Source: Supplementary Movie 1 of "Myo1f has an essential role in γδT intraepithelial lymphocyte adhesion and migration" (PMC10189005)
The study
The authors use mice lacking the long-tailed class I myosins Myo1e and/or Myo1f, motor proteins that link actin to the plasma membrane, to test what these do in γδ T intraepithelial lymphocytes (IEL) from the small intestine.

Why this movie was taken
It is the wild-type, no-chemokine condition of a 2D migration assay; other movies show Myo1f-/- cells or added CCL25. Purified, cultured γδ T IEL (2 x 10^5) were seeded for 30 min at 37 ºC in a collagen IV-coated Ibidi µ-Slide Chemotaxis chamber, non-adhered cells were removed, and complete RPMI-1640 medium was added. Single greyscale panel; no fluorescent marker is described. Stated timing is one frame every 30 s for 30 min, played at 10 frames per second; the file has 73 frames, more than this implies, so exact timing is unsure. No scale bar or clock.

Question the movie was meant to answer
How do wild-type cells behave on this surface without added chemokine, and how far, how fast and in what directions do they move, if at all?

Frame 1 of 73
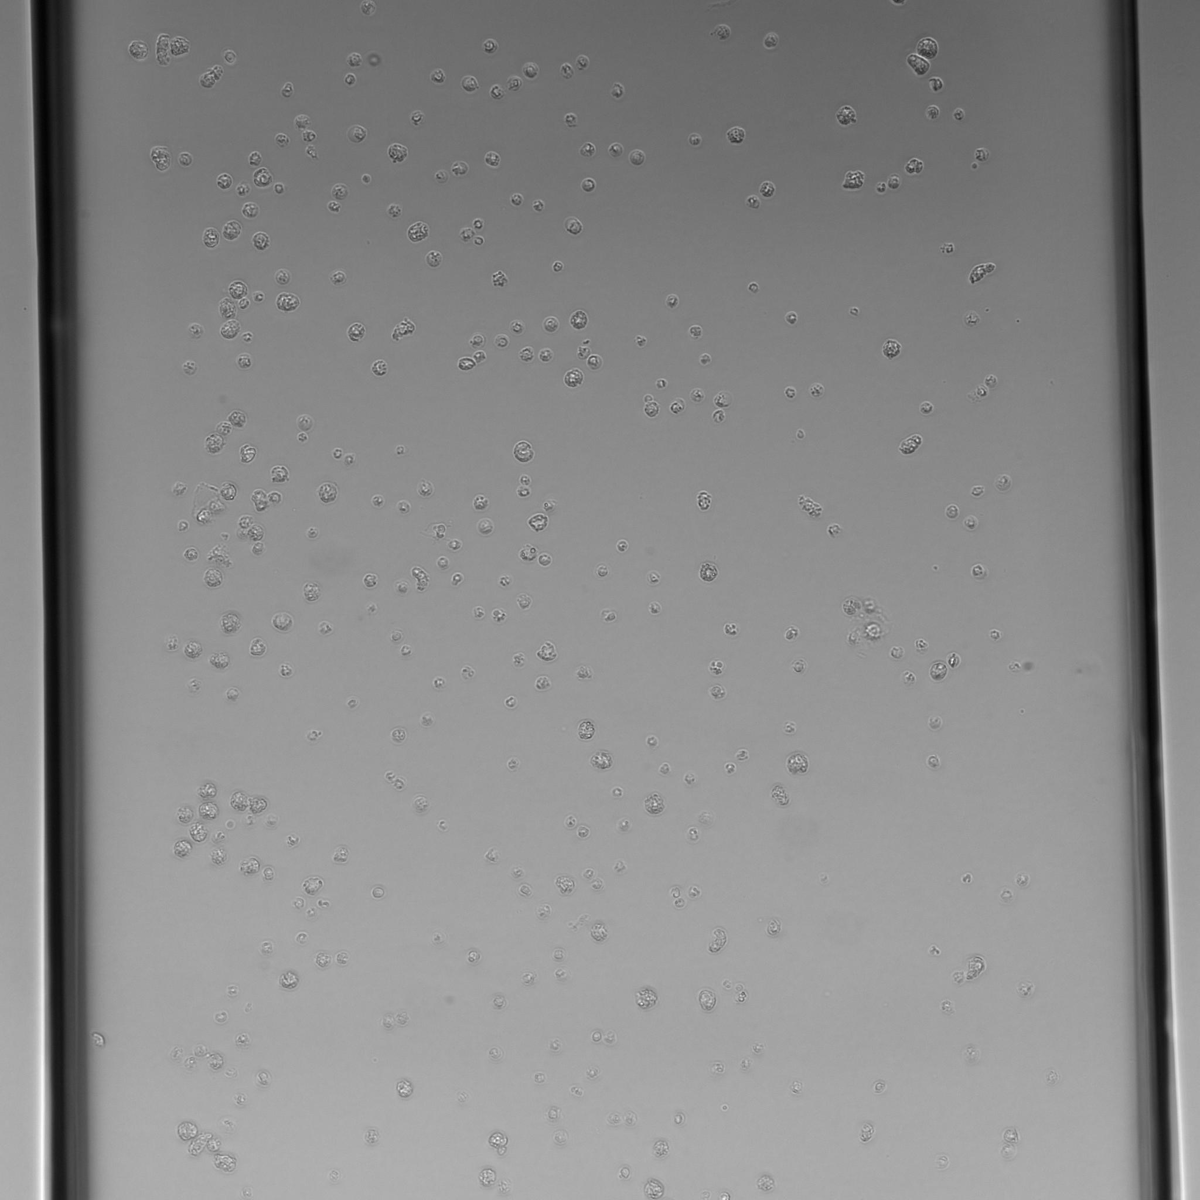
These are wild-type γδ T intraepithelial lymphocytes, which in the mouse gut patrol the epithelium, squeezing between enterocytes and along the basement membrane. Collagen IV, a major basement-membrane component, coats the floor here, and collagen-binding integrins probably provide the grip. In other motile T cells, actin polymerisation pushes out a leading edge while myosin II contracts the rear. Myo1e and Myo1f, both intact in these cells, tether actin to the plasma membrane and could influence protrusion, membrane tension and adhesion. With no CCL25 to engage its receptor CCR9, the movie tests basal motility: whether the cells crawl at all, and if so whether their paths have any preferred direction.

At the start, the cells sit scattered as single cells and small clusters, after a 30 min seeding and removal of unattached cells. Most are round and refractile, with few obvious lamellipodia or trailing uropods, so at this magnification most look little spread and unpolarised. Small cells lie among larger, granular ones; the larger ones may be activated blasts, though contaminating epithelial cells or dying cells are possible without a marker. A few elongated or lobed outlines could be polarising cells or touching neighbours. One frame cannot tell resting cells from crawling ones; displacement in later frames will.

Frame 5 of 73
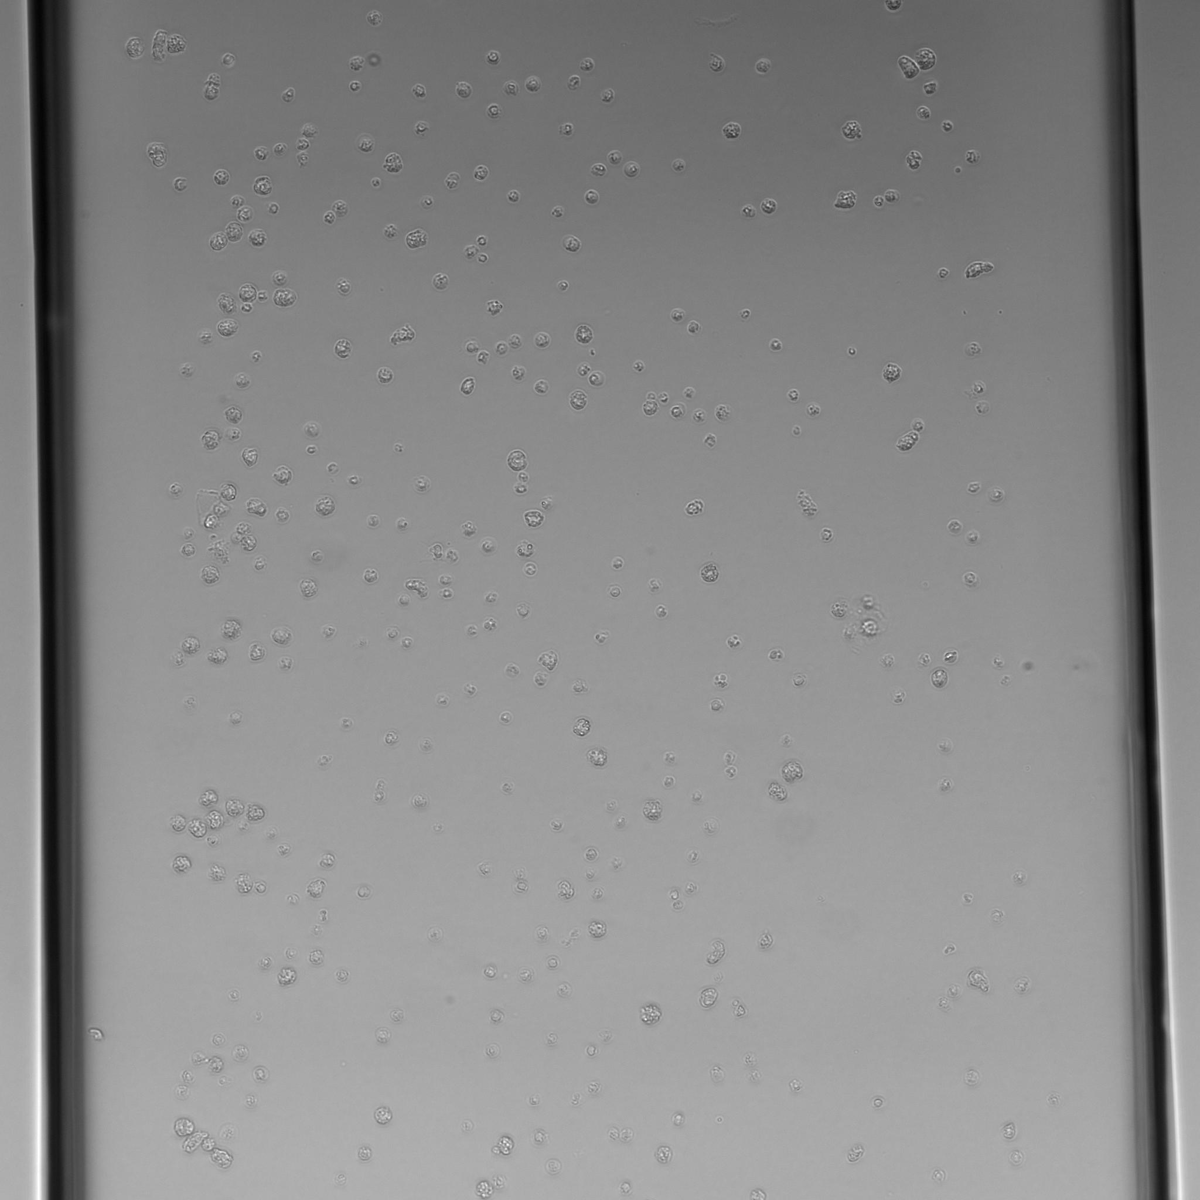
The lymphocytes separate into a mobile and a near-stationary fraction, but their movement looks more like passive drift than confirmed crawling. Across the field, many cells, small and large alike, shift steadily by up to about a large-cell diameter, mostly the same way along the channel walls. Others barely move, sometimes right beside moving ones, so a stage shift cannot account for it. Without chemokine, random crawling should scatter cells in all directions; a shared heading is better explained by residual medium flow or tilt carrying poorly attached cells, while firmer contacts, probably through integrins, hold the rest. A weak directional bias in active migration is still possible.

Most cells remain round, without the clear front and uropod typical of fast-crawling T cells. A few touching pairs change orientation, which either drift or weak traction could cause. Displacement alone should therefore not be counted as motility: turns, or paths against the shared heading, would be stronger evidence.

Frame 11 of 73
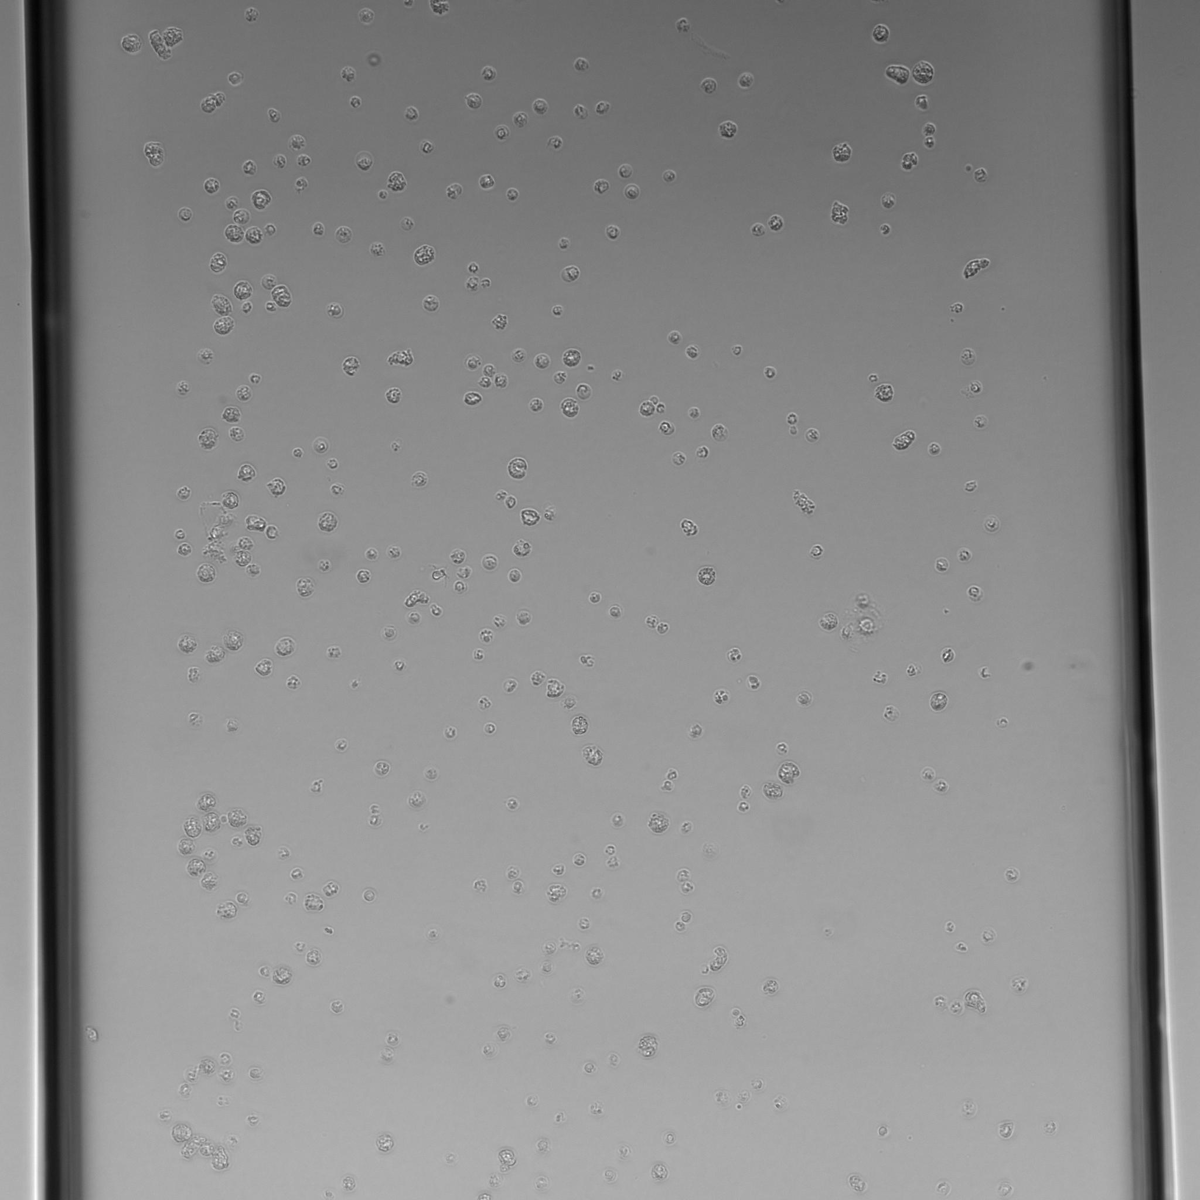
The lymphocytes still divide into moving and held cells, and the shared heading along the channel persists, so passive drift remains the simplest account of most displacement. The typical small cell advances about three-quarters of a large-cell diameter and the fastest about one and a half. The typical large cell advances less than half a diameter, because about two in five large cells stay in place against about one in five small ones. Grip therefore varies from cell to cell, probably with integrin contact, and is somewhat commoner among large cells.

Sideways movements have no common direction: shifts toward one wall and toward the other balance. In the loose group near one wall, some neighbours approach and others separate, opening the clump into an arc over successive frames. Uniform flow alone would not produce this, but thermal wandering of unattached cells could; weak crawling, cell–cell adhesion or rolling around anchored neighbours may also contribute. The cells remain mostly round, with no clear leading lamellipodium or uropod, so sustained polarised migration is not demonstrated. Actin-driven protrusions too small to resolve here remain possible. The sharper outlines of small cells late in the interval probably reflect focus, not spreading.

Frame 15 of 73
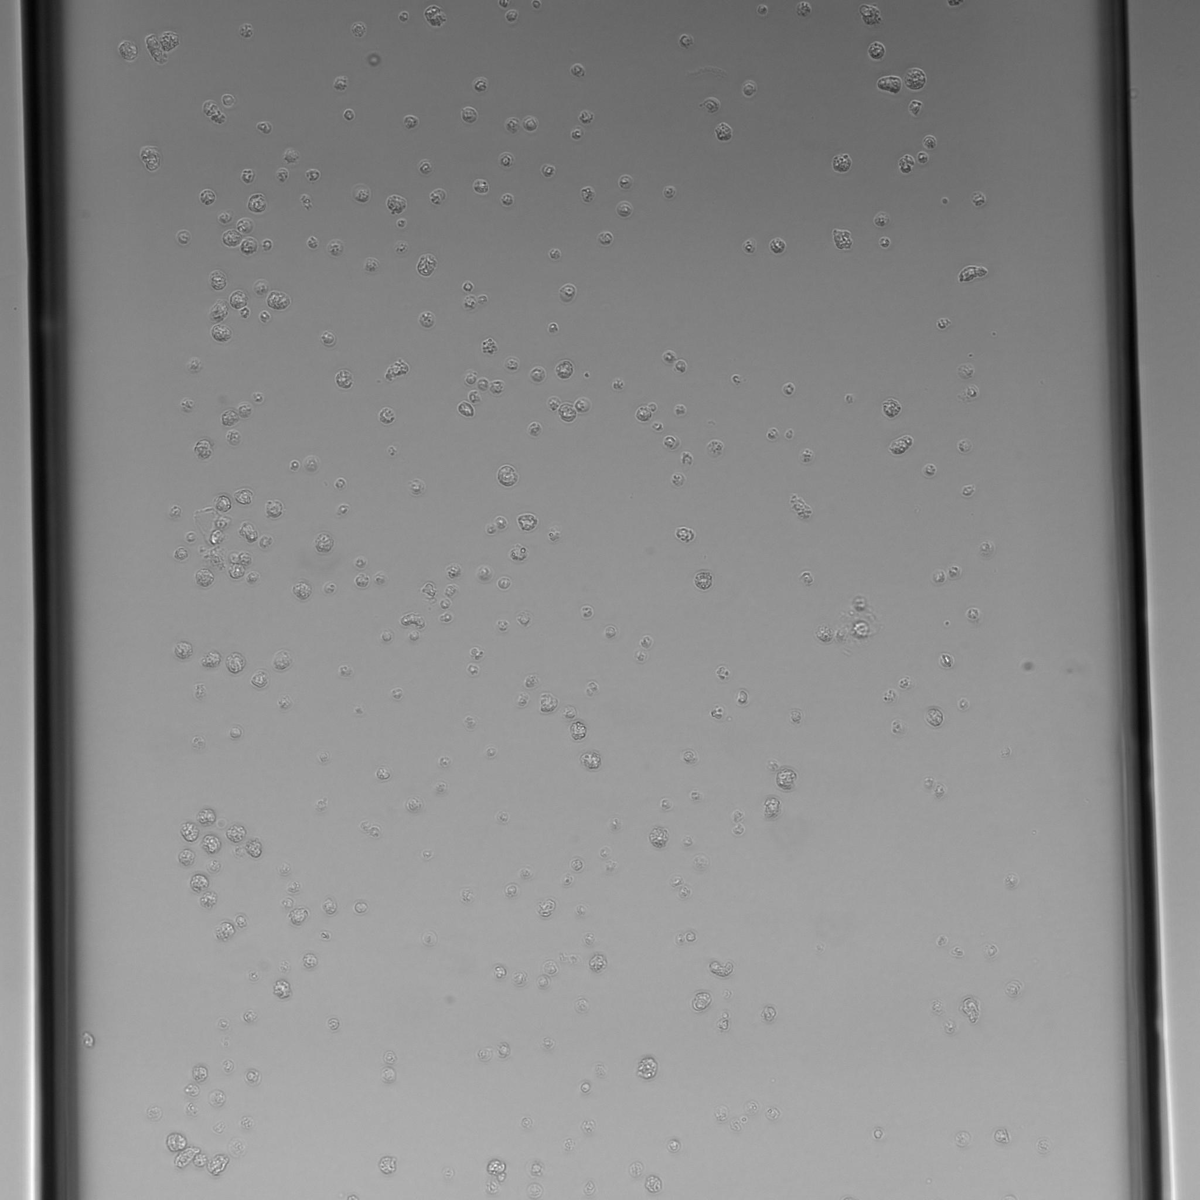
The lymphocytes keep drifting, with no visible switch to polarised crawling. Loosely held cells of both sizes again advance along the channel in the shared direction, by up to about one large-cell diameter, while others barely move. Two abrupt jumps, one along the channel and a later, smaller one mostly back with a slight sideways part, are shared with the channel walls, so they belong to the stage rather than the cells; the drift remains once they are subtracted.

In the loose arc near one wall, one rounded cell moves into the gap while its closest neighbour stays almost in place. This mismatch fits unequal attachment, probably different amounts of integrin contact, and weakens the case for the cluster moving as a unit; crawling or chance wandering by that one cell remains possible, but it shows no distinct lamellipodium or uropod.

A few elongated cells or doublets swivel, as objects pinned at one end might do in flow, although weak traction or thermal tumbling could also turn them. Many small cells fade as several larger ones sharpen, which supports a focus change rather than spreading, detachment or death.

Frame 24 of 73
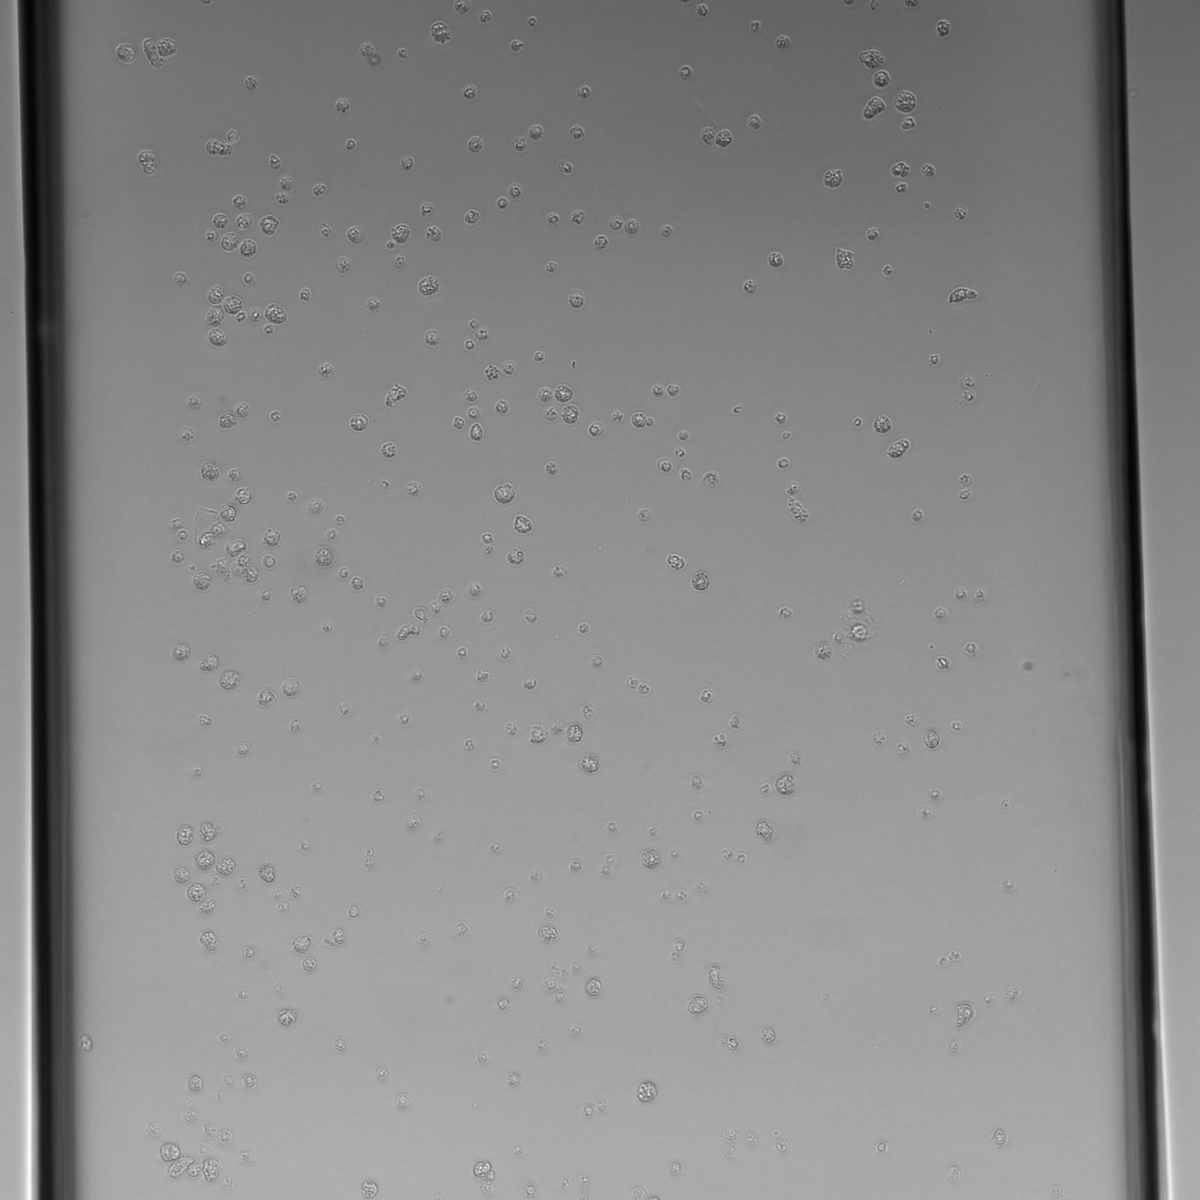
The lymphocytes keep drifting along the channel, but at only about two-thirds of their opening pace, and almost none reverses or turns against the shared heading. Fading residual flow would slow all loose cells together like this; so would gradually firmer adhesion. Many cells, large and small, advance about one large-cell diameter and the fastest nearly two. If the walls are about 1 mm apart, as in the standard slide, and the 30 s interval holds, that is roughly 3–4 µm per minute for typical loose cells and 7 for the fastest, speeds crawling T cells could also reach, so speed alone cannot separate crawling from drift.

Grip still differs between neighbours: of two small cells lying side by side, one travels almost three times as far as the other, and several large cells hardly move. In the loose arc, one cell leaves outward from the wall while its neighbour slips toward it. Unequal attachment, rolling contact or chance wandering could explain this; slow crawling remains possible. Elsewhere, a moving cell comes to lie near a nearly fixed one, which may be how some small clusters form.

Most cells remain round, without a distinct uropod, so sustained polarisation is still not evident.

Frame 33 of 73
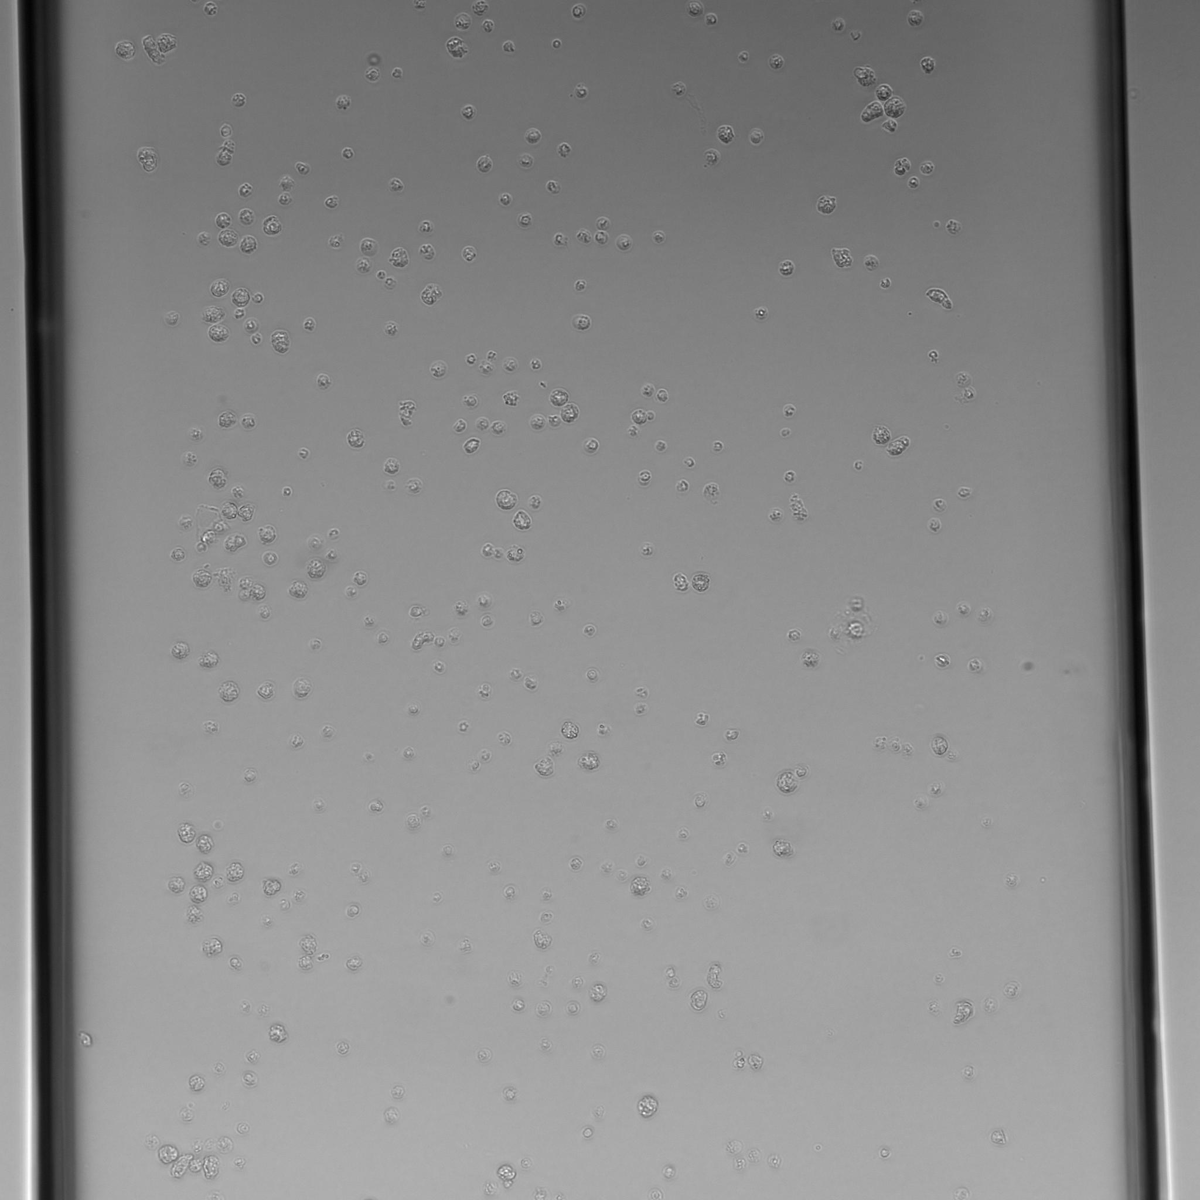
The lymphocytes mostly continue their shared, slowing drift, but one elongated cell near the far wall now gives a better hint of independent movement. It shifts gradually sideways by about two-thirds of its length, with almost no advance along the drift, broader end mostly leading and narrower end trailing. This fits a polarised cell with an actin-driven front. However, its two-lobed outline keeps the same length while its long axis tips first one way and then the other, which suits a stuck doublet tumbling on the surface at least as well.

Nearby, a loose group of large and small cells closes into a compact rosette as its outer members approach from different sides. Elsewhere, a drifting large cell stops beside a nearly fixed one, and two other neighbours meet. Held cells may catch drifting ones, with cell–cell adhesion keeping them together; chance wandering or short crawls could also draw the rosette in.

Most other cells stay round and either drift or hold, so without chemokine directed migration remains undemonstrated for the population.

